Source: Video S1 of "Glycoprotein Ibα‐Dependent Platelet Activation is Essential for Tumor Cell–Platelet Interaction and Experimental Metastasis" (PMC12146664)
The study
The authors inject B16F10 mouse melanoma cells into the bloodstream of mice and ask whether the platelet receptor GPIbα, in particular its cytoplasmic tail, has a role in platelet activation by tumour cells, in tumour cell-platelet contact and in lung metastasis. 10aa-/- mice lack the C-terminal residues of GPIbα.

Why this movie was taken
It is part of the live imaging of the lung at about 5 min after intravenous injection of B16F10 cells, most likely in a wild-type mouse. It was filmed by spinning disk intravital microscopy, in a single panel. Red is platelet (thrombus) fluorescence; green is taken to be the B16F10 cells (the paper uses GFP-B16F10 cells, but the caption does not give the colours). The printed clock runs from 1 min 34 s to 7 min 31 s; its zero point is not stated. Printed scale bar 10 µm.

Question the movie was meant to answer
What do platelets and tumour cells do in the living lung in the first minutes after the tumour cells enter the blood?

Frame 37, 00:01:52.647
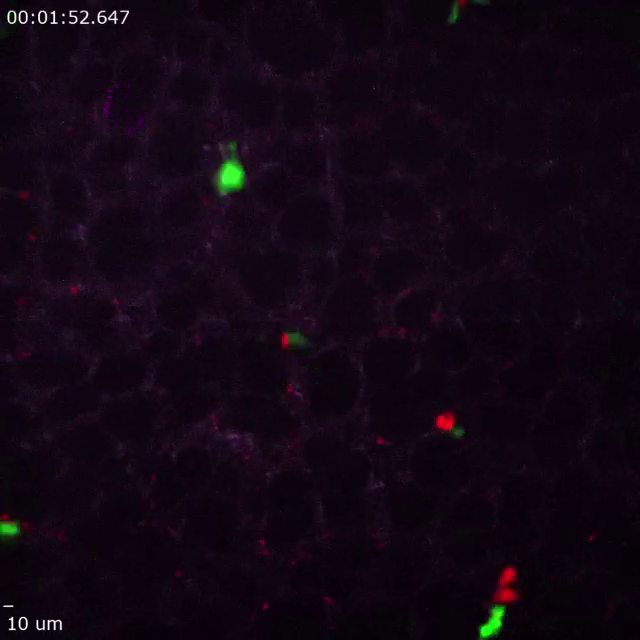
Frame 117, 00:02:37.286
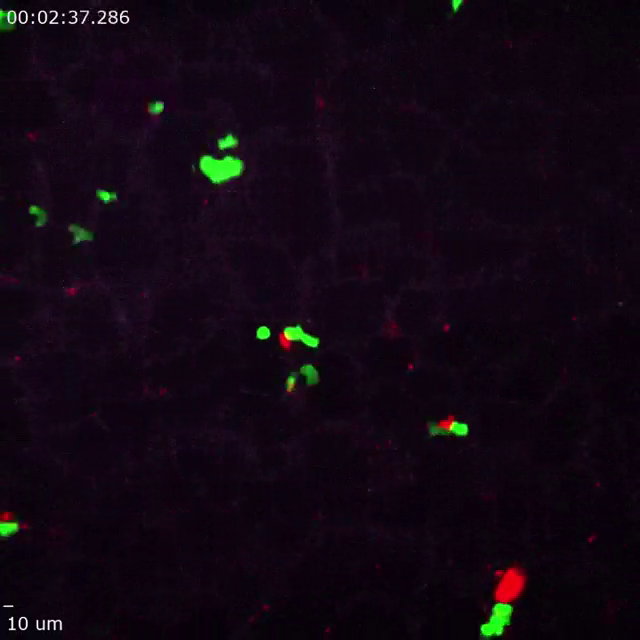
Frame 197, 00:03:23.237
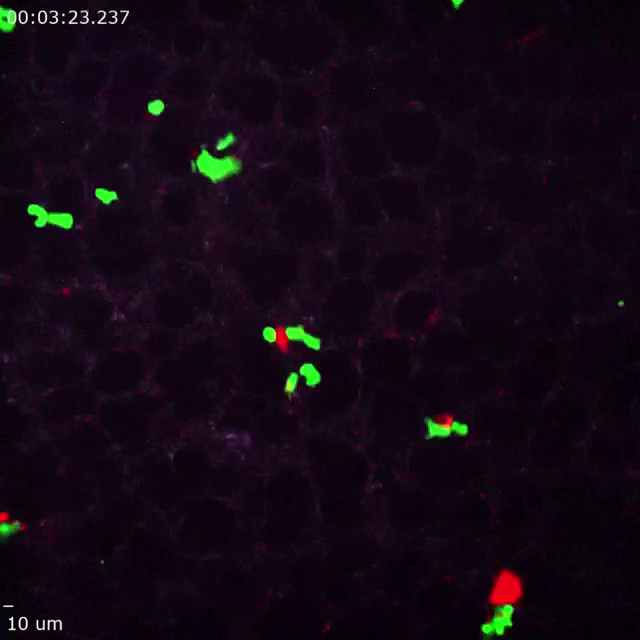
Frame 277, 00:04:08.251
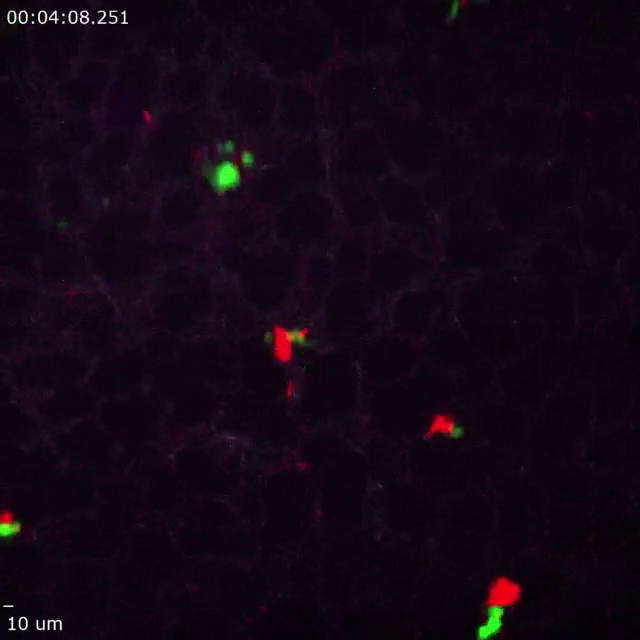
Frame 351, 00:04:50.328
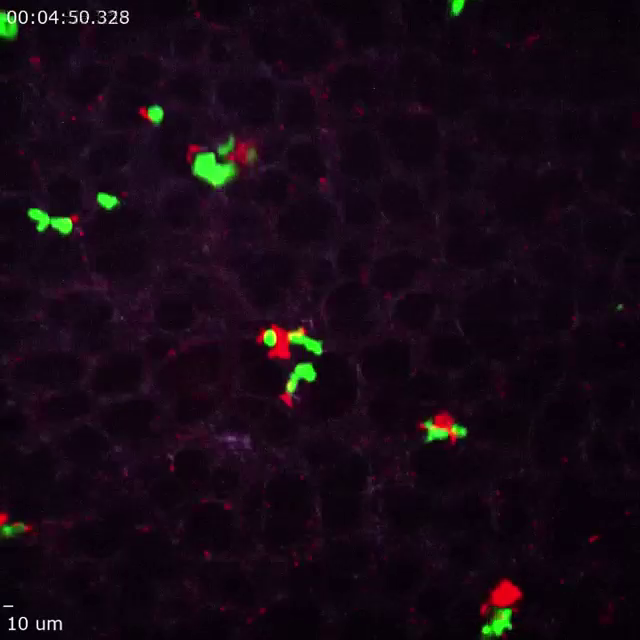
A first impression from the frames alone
One few-second window contains two cells slipping and a new tumour body lodging, at three separate sites. The three-lobed cell still has its lobed shape at 3:13.8 and lies as a rod against its neighbour at 3:23.2. My notes place the round cell's jump between 3:20 and 3:23, and the new body beside the largest cell is present by 3:24.6. The notes treated the slips and the arrival separately. Together they suggest one haemodynamic surge that freed wedged cells and delivered new material. If so, arrest here is set by local pressure balance rather than firm adhesion. The cause is inference, because flow is not labelled.

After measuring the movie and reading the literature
Two trapped tumour cells slip, another body appears
In one film of a mouse lung, two of twelve tracked tumour bodies shifted and a new one appeared within about seven seconds, but in sequence rather than together and with one shift already long under way, so a shared pressure surge is neither shown nor fully excluded.

The test that would decide the cause, measuring flow or pressure during the event, cannot be done on this film. What follows separates what is seen from what is guessed.

Minutes after melanoma cells enter the blood they sit in lung vessels, mostly still. Around 3:20, two of twelve tracked green regions move by a large step and one new body appears. At matched focus the left lobed cell slides about 17 µm between 3:13.8 and 3:23.2, passing through intermediate positions. The small central cell moves about 6 µm and ends as an oval against a platelet clot. A body about 12 µm across appears beside the largest cell and stays. Unmoved neighbours exclude drift and focus as the explanation.

The events are sequential. The lobed cell is fastest between 3:19.2 and 3:20.4. In a blurred frame at 3:21.8 the central cell still has its old position, so it most likely moved between then and 3:23.2. The new body is absent at 3:23.2 and present at 3:24.6. The lobed cell had also been creeping the same way for about 90 s, so its release was not sudden.

Chance is my preferred reading, though not comfortably. Other bodies slide or appear elsewhere in the film. With five to eight such events, three within seven seconds has a probability of about 0.01 to 0.05, before allowing for a window picked afterwards. Two points favour a shared change: that clustering, and the kidney-shaped cell, whose slow slide seems to start at or just after the window (onset not measured). Against it, ten of twelve pre-existing regions show no large step, and tissue displacement and focus are ordinary. I give a shared change about 18%. The new body could also be a fragment or have risen into focus; its approach was not filmed. The film does not test adhesion, so it cannot show that pressure balance rather than adhesion sets arrest.

One correction matters: the layout matches the panel labelled 10aa-/- in Figure 2G, and s004 matches the wild-type panel with about four times the final red area. This film is very probably the mutant. One early film per genotype, with s004 hard to score, cannot say whether slipping differs between them.

Figure 2G plots thrombus fluorescence, and the passages read do not describe these movements. Arrest of melanoma cells mainly by size is known in zebrafish. What remains is a loose coincidence in one film.

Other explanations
Shared haemodynamic or ventilatory change lasting several seconds (about 18%). For: the time clustering and possible kidney-cell onset. Against: sequential events, one already under way, most bodies still, no tissue or focus excursion. A change without optical signature is not excluded.
Local coupling of two events, for example growing clot or arriving body rerouting flow (about 10%). For: the round cell ends as an oval against the platelet clot. Against: the new body is about 180 px away and appears after the round cell has moved; no connection is visible.
Pure focus or splice artefact (about 2%). For: five regions (largest, rod above it, right, left edge, bottom right) do show a joint false-looking step at about 181-184 s, outside the window and attributable to focus. Against: the three events persist at matched focus beside unmoved neighbours.
Separate question, the new body's origin: a fragment of the largest cell or material rising into focus rather than an arrival (about 30%). For: it lies beside that cell, no approach was filmed. Against: that cell's area does not fall (854-860 px before, 874-941 after) and the body is absent before and present after at both focal depths. Area in one plane does not exclude shedding.

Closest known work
PMC5613480 (opened, passages only): intravital imaging in adult zebrafish; injected melanoma cells flow or are stably arrested, primarily by size restriction. Same: mechanical arrest of melanoma cells. Left as new: only that two lodged bodies in mouse lung slip and one appears within seconds in one film, with no shown common cause.
PMC8222393 (abstract only): flow profiles permissive for arrest. Same: flow matters for arrest. Differs: no second-scale slips in the abstract.
PMC7933415 (abstract only): stromal cells entrapped in mouse lung vessels; another cell type.
PMC12376581 (abstract only): tumour cells shed fragments at bifurcations in microfluidic models; bears on the fragment rival.
Six searches found no report of synchronous slipping at separate lung sites; they cover only open titles and abstracts.

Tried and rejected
Exact synchrony: not supported; different sampling intervals.
Whole-field jerk and focus artefact: rejected at matched focus with unmoved neighbours.
Red specks as a flow marker: 9.9 in the window against 19.5 overall (SD 14.6), lower not higher; depends on focus, so not a flow test.
Passing green objects: none in the window, but the search was not shown to find a known passing cell, so it does not count.
Step detection: recovers the lobed, round and top-round cells, but gives focus-driven peaks for small and edge bodies, including a joint one at 181-184 s; too noisy for small bodies in s004.
Not run: kidney-cell onset timing, and a chance test corrected for the post hoc window.

